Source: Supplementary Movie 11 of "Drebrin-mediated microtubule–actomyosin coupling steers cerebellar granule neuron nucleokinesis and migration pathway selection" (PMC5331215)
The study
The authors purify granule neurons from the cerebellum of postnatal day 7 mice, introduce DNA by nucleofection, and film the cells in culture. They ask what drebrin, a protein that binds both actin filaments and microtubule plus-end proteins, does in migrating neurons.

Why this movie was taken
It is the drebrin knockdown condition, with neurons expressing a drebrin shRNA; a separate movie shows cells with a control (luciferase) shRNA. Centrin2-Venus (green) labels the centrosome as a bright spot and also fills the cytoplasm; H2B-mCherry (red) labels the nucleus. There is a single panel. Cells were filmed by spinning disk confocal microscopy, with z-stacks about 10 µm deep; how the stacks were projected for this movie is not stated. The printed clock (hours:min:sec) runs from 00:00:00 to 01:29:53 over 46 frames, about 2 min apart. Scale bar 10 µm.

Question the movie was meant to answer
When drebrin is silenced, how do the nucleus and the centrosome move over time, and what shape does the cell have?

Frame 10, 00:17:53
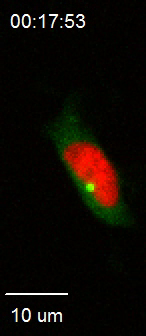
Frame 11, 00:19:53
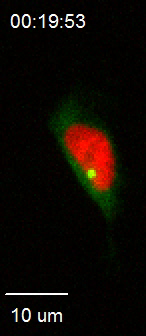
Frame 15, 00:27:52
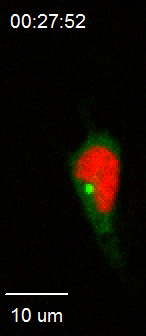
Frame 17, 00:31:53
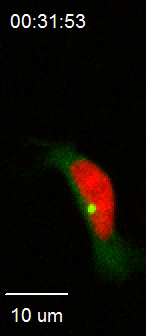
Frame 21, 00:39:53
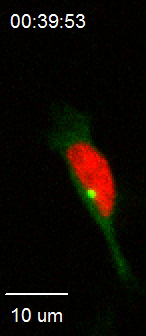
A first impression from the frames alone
Repeated pole-to-pole reversals at loosely similar intervals suggest a polarity oscillator, not a random loss of direction. Frames: after the first run, the soma turns near 14-16, 24-26, 33-34, 49-51, 64-66 and 78-80 min, leaving roughly 9-16 min between turns. The pole about to win often fills or extends before the soma moves (frames 8, 17, 33-34). In the summary's comparison, the control nucleus had a similar frame-to-frame path (about 51 versus 53 µm) but a net displacement of about 34 versus 10 µm, so direction is lost, not motility. Established: granule neurons can step backward normally, and other cells with disturbed microtubule-actomyosin balance can show cortical oscillations. Inference: drebrin may help microtubules stabilise one winning pole; without it, two competing fronts could each build up and then exhaust themselves. Six turns are too few to prove periodicity.

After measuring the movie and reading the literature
Drebrin-depleted neuron repeatedly reverses; oscillator unproven
In the one drebrin-knockdown cell filmed, the neuron turns back six times in 90 minutes along one line while one control cell keeps going, but six turns in one cell cannot tell a clock from ordinary persistent wandering.

The tests an oscillator needs, namely many knockdown cells, a rescue and reporters at both poles, cannot be run here: there is one drebrin shRNA movie and one trackable cell. What follows describes that cell.

It does not stop; it stops going anywhere. Its nucleus travels 52 µm in 90 min, like the control nucleus (50 µm), but ends 9.7 µm from its start against 33.6 µm. The difference comes from six reversals along one axis, at about 14, 22, 32, 46, 60 and 76 min, each ending a leg of 4.9-7.5 µm. They survive changes of threshold and axis. A neighbour that moves independently rules out stage drift. The first reader saw real turns.

Timing is ambiguous. The intervals after the first turn (8, 10, 14, 14, 16 min) are more even than persistent-walk or memoryless models usually give (P about 0.02-0.04, chosen after seeing the data), and the autocorrelation trough is borderline (P=0.058). The number of turns (P=0.29) and spectral peak (P=0.33) are ordinary, and the intervals lengthen. A cell needing minutes to build each leg cannot re-reverse at once, which alone evens the intervals (inference).

The claim that the winning pole fills first is not a consistent rule. At the turn, cytoplasm still favours the old front in five of six cases; at 46 min it already favours the new one. Filling follows motion by about two frames overall. In the reader's favour, the new process lengthens in the step to the turn in four of six, and at 64-66 min the filling flips before the fast phase. Against, the soma backs away from a lower process still growing to 14 µm. The centrosome does not predict direction, but that test is weak even in the control.

None of five comparison cells (control, EB1M, EB3M, Siah2, Siah2 plus resistant drebrin) shows repeated reversals of 2 µm, though the last track is unreliable and has much backward motion, and Siah2 turns six times at a lower threshold. EB3M and Siah2 disturb the same pathway, so their lack of the pattern counts against a general mechanism. The turn at 60 min follows a close approach by a neighbour; the first three turns have no neighbour in view.

The paper reports randomized direction, with pooled plots from at least 57 cells and a folded track sampled every 14 min, without turn timing. It notes that normal granule neurons stochastically reverse. Oscillating opposite fronts are known in melanoma cells.

Verdict: reversals seen in one cell; loss of direction already published; periodicity, cause and mechanism untested. Turn intervals from the authors' existing tracks would decide.

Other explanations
1. Oscillator of two competing fronts (about 10%). For: interval CV 0.24, trough -0.47, new-front process lengthening at 4 of 6 turns. Against: ordinary spectral peak and turn number, lengthening intervals, filling level following motion, 0 of 5 comparison cells including EB3M and Siah2.
2. Contact with the neighbour (about 10%, some turns only). For: vertical gap to the neighbour falls from about 5 µm (frame 23) to 0.2 µm (frame 29), then the neighbour withdraws and the main cell turns away at 31. Against: no neighbour in view at turns 8, 12, 17; at turns 24 and 39 the main cell turns toward it.
3. Drift, focus or tracking artefact (under 3%). Against: neighbour moves independently, processes change relative to the nucleus, turns survive threshold and axis changes.
4. Normal granule-neuron reversals unrelated to knockdown (not excluded with one cell; overlaps the best explanation). For: source says CGNs 'can stochastically change migration directions'; wild-type nuclei take frequent backward steps. Against: the control and EB1M main cells show 1 and 0 turns.

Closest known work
Nearest: PMC5331215 (opened, source), same condition and loss of direction, called random. Left as new: only the turn count and timing in one cell.
PMC5436877 (opened): model of melanoma cells with persistent, random or oscillatory opposite lamellipodia out of phase; same proposed kind, different cell, no drebrin.
PMC11310688 (opened): wild-type granule cell nuclei advance with frequent backward steps, suggested motor tug-of-war; no sustained two-pole reversals in passages read.
PMC13538037 (opened): oscillatory neurite growth and somatic actin waves in unpolarised cortical neurons; axon choice, not soma migration.
PMC10695954 (opened): interneurons reverse polarity when the centrosome selects a new leading process; no regular timing in passages read.
PMC4422745 (opened): drebrin-depleted neuroblasts unpolarised, overexpressing ones bipolar; no reversal timing found.
PMC4289176 (opened by keyword): CGN leading-process actomyosin; no soma reversals found.
PMC3356577, PMC10014943 (abstract only): drebrin in oculomotor leading processes; Rac-Rho-paxillin oscillation model.

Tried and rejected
Correction to the first version: asymmetry at turn 24 is +0.29, not +0.02, so that turn agrees with filling-first; 'contradicted' is softened to 'not a consistent rule'. Periodogram and autocorrelation versus AR(1): no significant peak, trough borderline. Shuffled-step null rejected because it removes persistence. Half-cell filling gave the same lag (0.59 at -2 frames); process-length difference not significant (P=0.11). Centrosome offset predicts nothing in the knockdown, but reaches only 0.24 in the control, so this negative counts little; the spot search was limited to about 2.2 µm around the nucleus, so control offsets are approximate. First tracker failed without a scale bar and was replaced. Scale in EB1M and EB3M movies assumed equal. Literature searches saw open-access titles and abstracts only.

